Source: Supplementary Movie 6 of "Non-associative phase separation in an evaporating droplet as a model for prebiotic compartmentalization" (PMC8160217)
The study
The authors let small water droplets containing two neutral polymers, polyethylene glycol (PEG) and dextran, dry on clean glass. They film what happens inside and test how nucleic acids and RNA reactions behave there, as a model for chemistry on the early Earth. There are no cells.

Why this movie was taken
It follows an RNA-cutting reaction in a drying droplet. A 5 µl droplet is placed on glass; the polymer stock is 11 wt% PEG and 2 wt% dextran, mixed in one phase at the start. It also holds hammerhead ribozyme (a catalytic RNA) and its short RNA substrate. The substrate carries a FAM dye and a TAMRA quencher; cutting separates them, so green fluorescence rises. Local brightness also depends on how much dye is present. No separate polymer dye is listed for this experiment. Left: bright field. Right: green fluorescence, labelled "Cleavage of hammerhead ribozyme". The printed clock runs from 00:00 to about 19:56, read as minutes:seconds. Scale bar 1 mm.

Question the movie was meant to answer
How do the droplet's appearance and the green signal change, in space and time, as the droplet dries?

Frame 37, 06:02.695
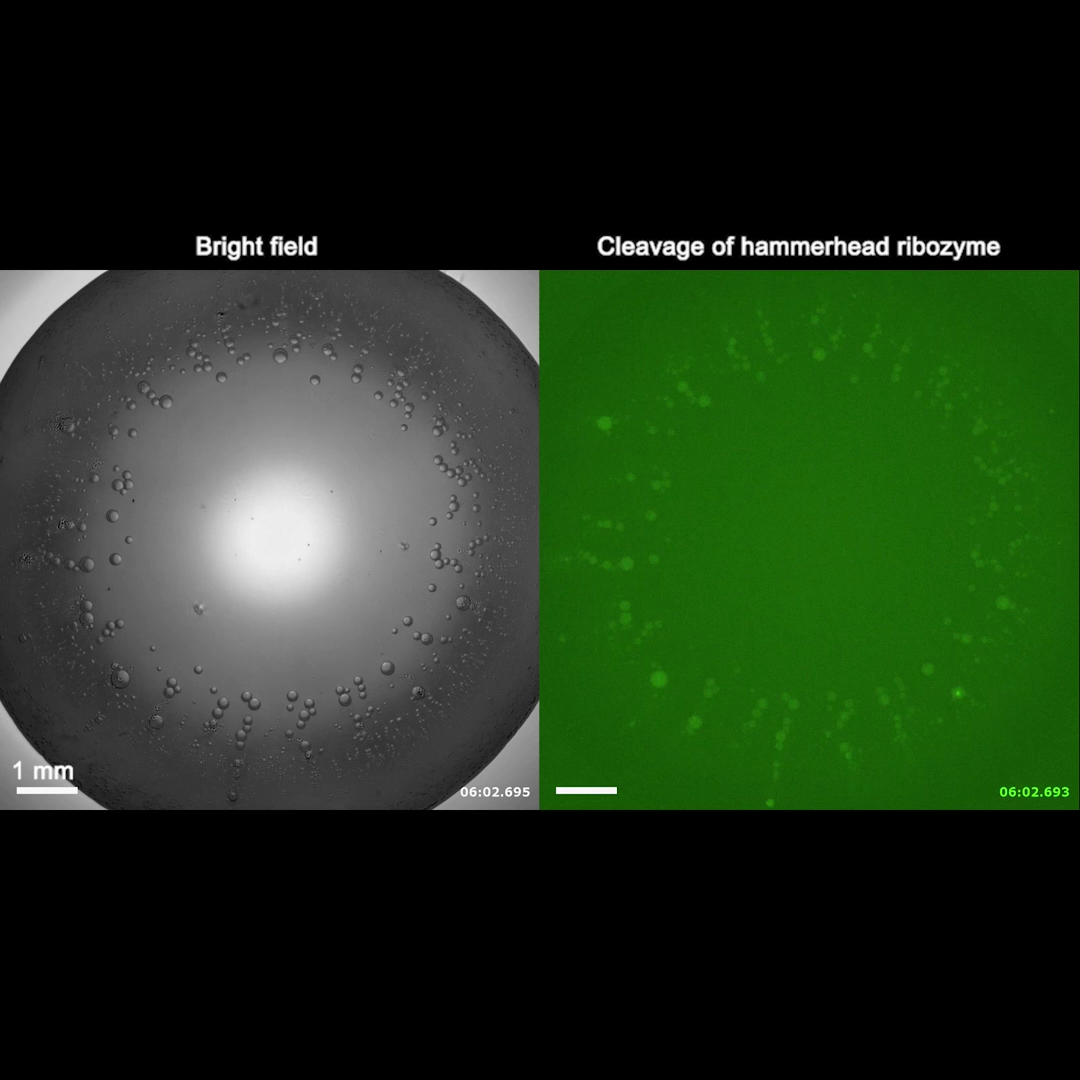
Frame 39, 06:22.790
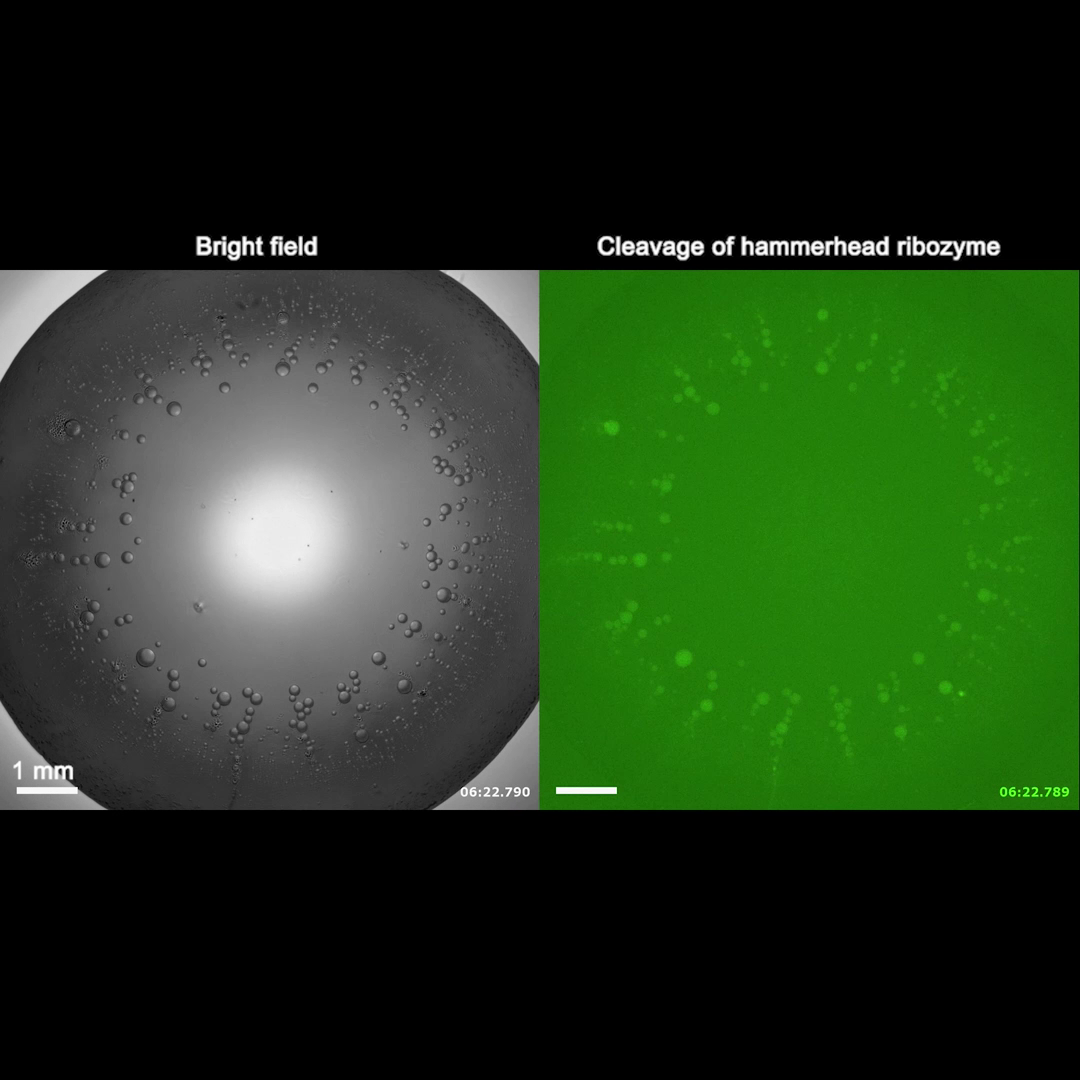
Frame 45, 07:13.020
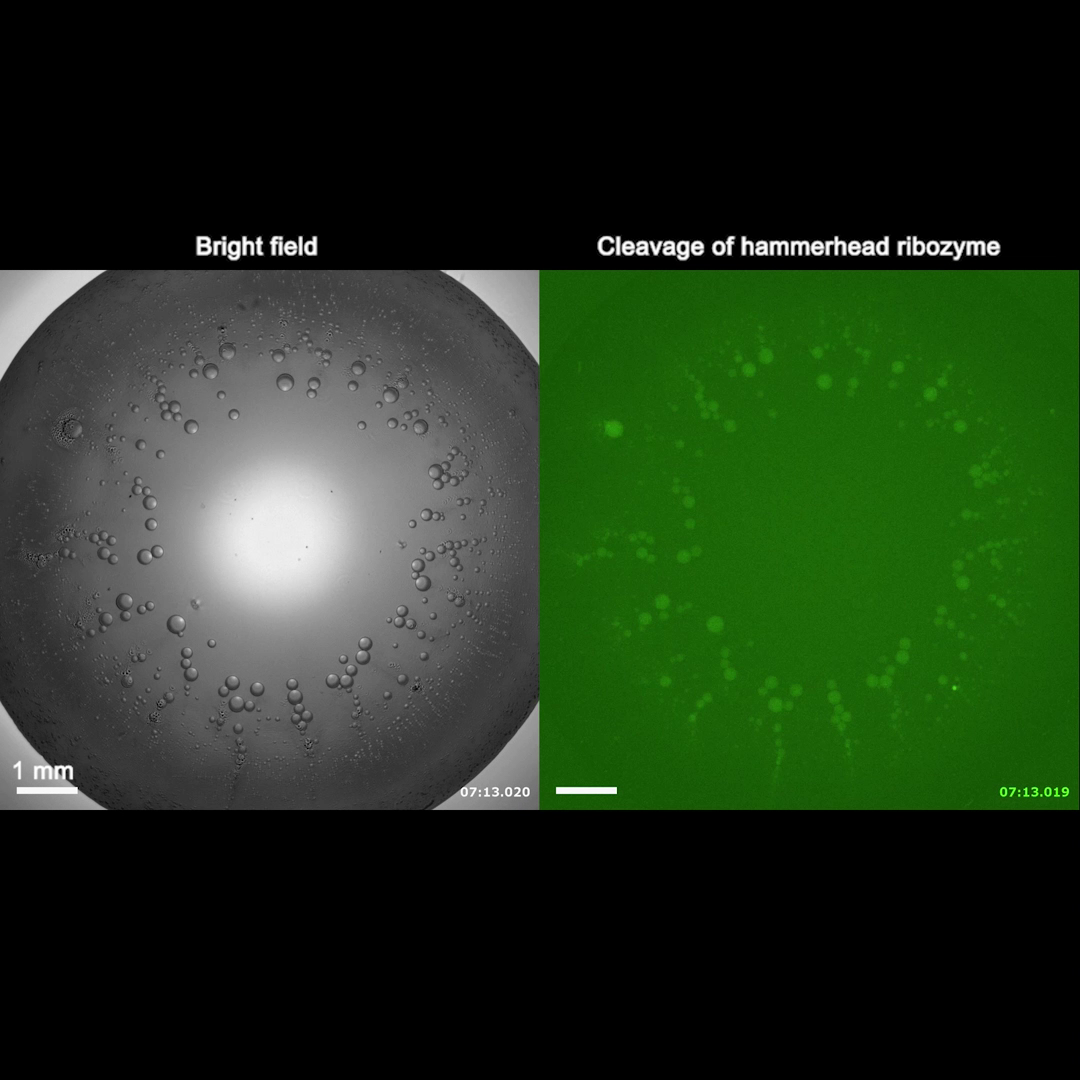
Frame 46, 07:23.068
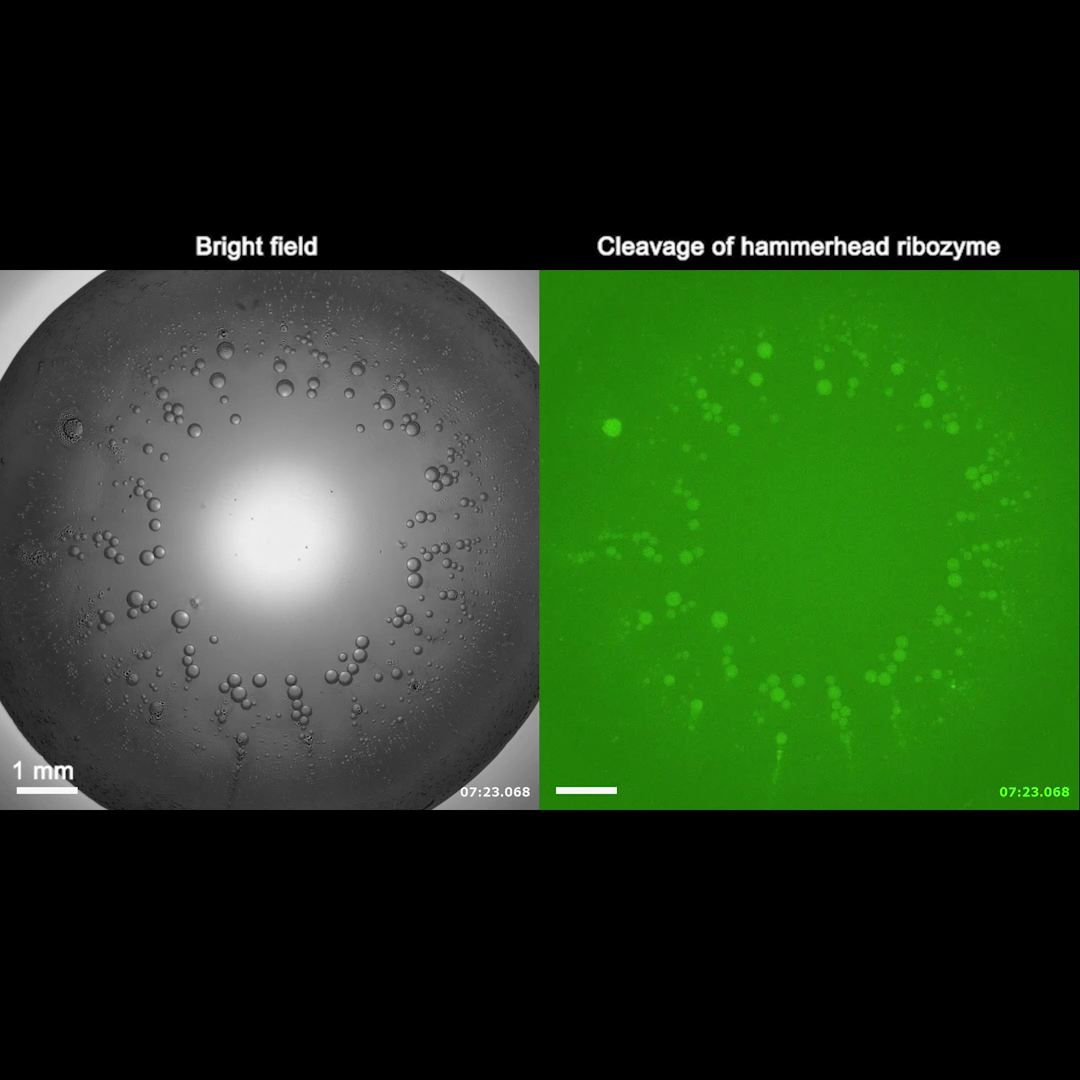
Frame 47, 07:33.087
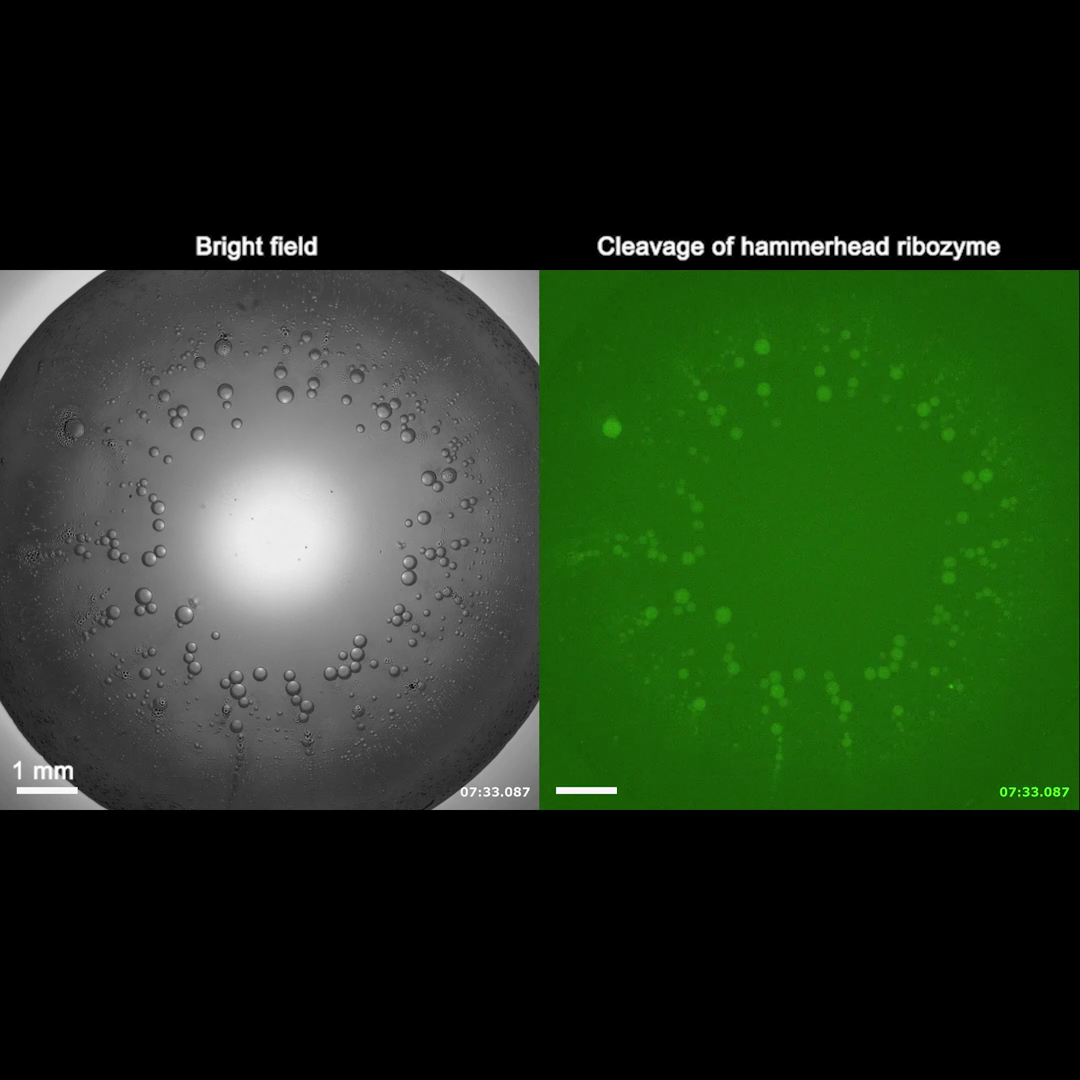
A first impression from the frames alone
The same spot on the glass captures two droplets in succession. Seen: a large, strong FAM droplet holds one position from about 05:42 to 09:23 and leaves by about 10:03. By 11:44-12:04 a new droplet is growing at almost the same position, and it is still there at 19:56. Returning to one location fits a lasting feature of the surface or supply better than chance sticking. Inference: a hydrophilic glass defect, a dextran-rich film left by the first droplet, or a fixed feeder stream from the rim could make this a site that repeatedly builds RNA compartments. If so, surface heterogeneity, as well as phase behaviour, decides where RNA is stored and which compartments escape fusion.

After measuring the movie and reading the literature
One spot held three RNA droplets in turn
In one film of a drying polymer droplet, a single spot near the edge held an RNA-rich droplet, lost it to the centre, collected a larger one, lost that too, and then kept a third until the film ended, although what holds them there is not visible.

The test that would show a lasting surface feature, drying again on the same registered glass, cannot be run here, and a general test for reused sites came out negative (p=0.35 and 0.23). What follows is one site in one movie.

As the droplet dries, small dextran-rich, RNA-holding droplets form near the edge, merge and run to the centre. One spot on the left breaks the pattern. The first reader reported two large droplets there in succession. The pixels confirm this and add an earlier, smaller one.

The image does not shift during the event. A small droplet sits at the spot in frames 17-24, while 12 linked neighbours move inward by a median of 18 px over frames 18-24; it leaves in frames 25-28. Another collects from about frame 30, grows to 11.7 px radius (about 195 µm) and slides off at frame 59. A faint spot is back by 61, a droplet by 64, and it stays to frame 120 at about 8.5 px. The last two mean positions lie 0.9 px apart. Of 19 droplets in the same ring at frame 35, only this one kept its place to frame 58.

Why here is unknown. The spot lies on a radial thread of tiny droplets. About a dozen such streaks exist, and two others are loosely reused, so a feeder stream is a serious rival. It explains the angle better than the fixed radius. Leftover material is another: a clump of tiny droplets stays after the first departure, and the last droplet forms on the thread left by the second. A glass patch is possible, but bright field shows no mark before droplets arrive, and the occupants wobble by 5-8 px. The chance of a late pinned droplet within 6 px of this spot is about 1.5%, or 0.2% for a large one, but the spot was chosen afterwards.

No clear repeat was seen in 5 other movies, two examined closely.

The source paper reports rim pinning and growth by merging, blamed on low liquid height. Supplementary Fig. 11 shows a droplet at the left without comment and skips the exchange. The nearest other paper opened has dextran domains fixed at the edge through wettability, with no refilling. New here is the succession at one place. It is seen; its cause and generality are untested.

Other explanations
A. Fixed feeder stream or flow-cell boundary without a glass feature (about 35%). For: about a dozen radial streaks persist at roughly fixed angles; two other positions are loosely reused, near (85,616) in frames 28-40 and 54-68 and near (108,681) in frames 28, 46-57 and 67-76. Against: those droplets left, and a stream fixes an angle more readily than a radius.
B. Material left behind: a clump of tiny droplets, a dextran film or a tail end seeds the next droplet (about 30%, may act with others). For: a clump remains after the first leaves, frames 25-30, and the last forms on the thread behind the departing tail. Against: it does not explain the first stop at frames 17-24; no dextran label in this movie.
C. Chance late pinning (about 10%). Density of late pinned droplets gives about 1.5% (any) or 0.2% (large) within 6 px of a named spot, but the spot was chosen afterwards and streams make droplets non-uniform. Rotation test over outer visits: 4 raw pairs against 2.94, p=0.35; brighter visits 1 against 0.27, p=0.23. This does not reject chance for outer revisits in general.
D. Drift, splice or one droplet returning: excluded.

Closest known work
PMC8160217 (source; opened): same system, pinned rim droplets that grow by merging, explained by low height. Left as new: one site occupied three times, two of the holds while neighbours moved in.
PMC8954583 (opened by keyword): nearest other paper; drying dextran-PEG droplets whose dextran-rich domains keep a fixed outer position while PEG recedes, explained by wettability. Same: dextran domains holding to the surface. Differs: dilute regime, contact-line ring, no release and replacement.
PMC12557379 (not opened): theory of PEG/dextran adsorption and wetting; mechanism only.
PMC10515642 (not opened): phase separation in drying binary droplets; no site reuse in the abstract opening.
Three searches showed no report of a refilling site; the search was limited. Pinning and depinning at surface heterogeneity is established knowledge.

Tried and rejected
First crop missed the site. First blob detection gave no output. Rim fit failed on frames 60 and 120, so only the frame 10 centre is used. Panel-edge artefacts at x=536 were removed. A tracked inward-displacement comparison had n=1 and 3 and is not used. Rotation test not significant (p=0.35, 0.23). With the stricter threshold from frame 32 and from frame 65 the site droplet is below threshold at the start, so the held count is 0 of 2 and 0 of 1. The frame 17-24 occupant was not linked automatically in bright field (empty site lists) and rests on images and local green measurement. Weak extra revisits such as (407,688) to (411,684) were not checked by eye. A visible dust speck was not supported.

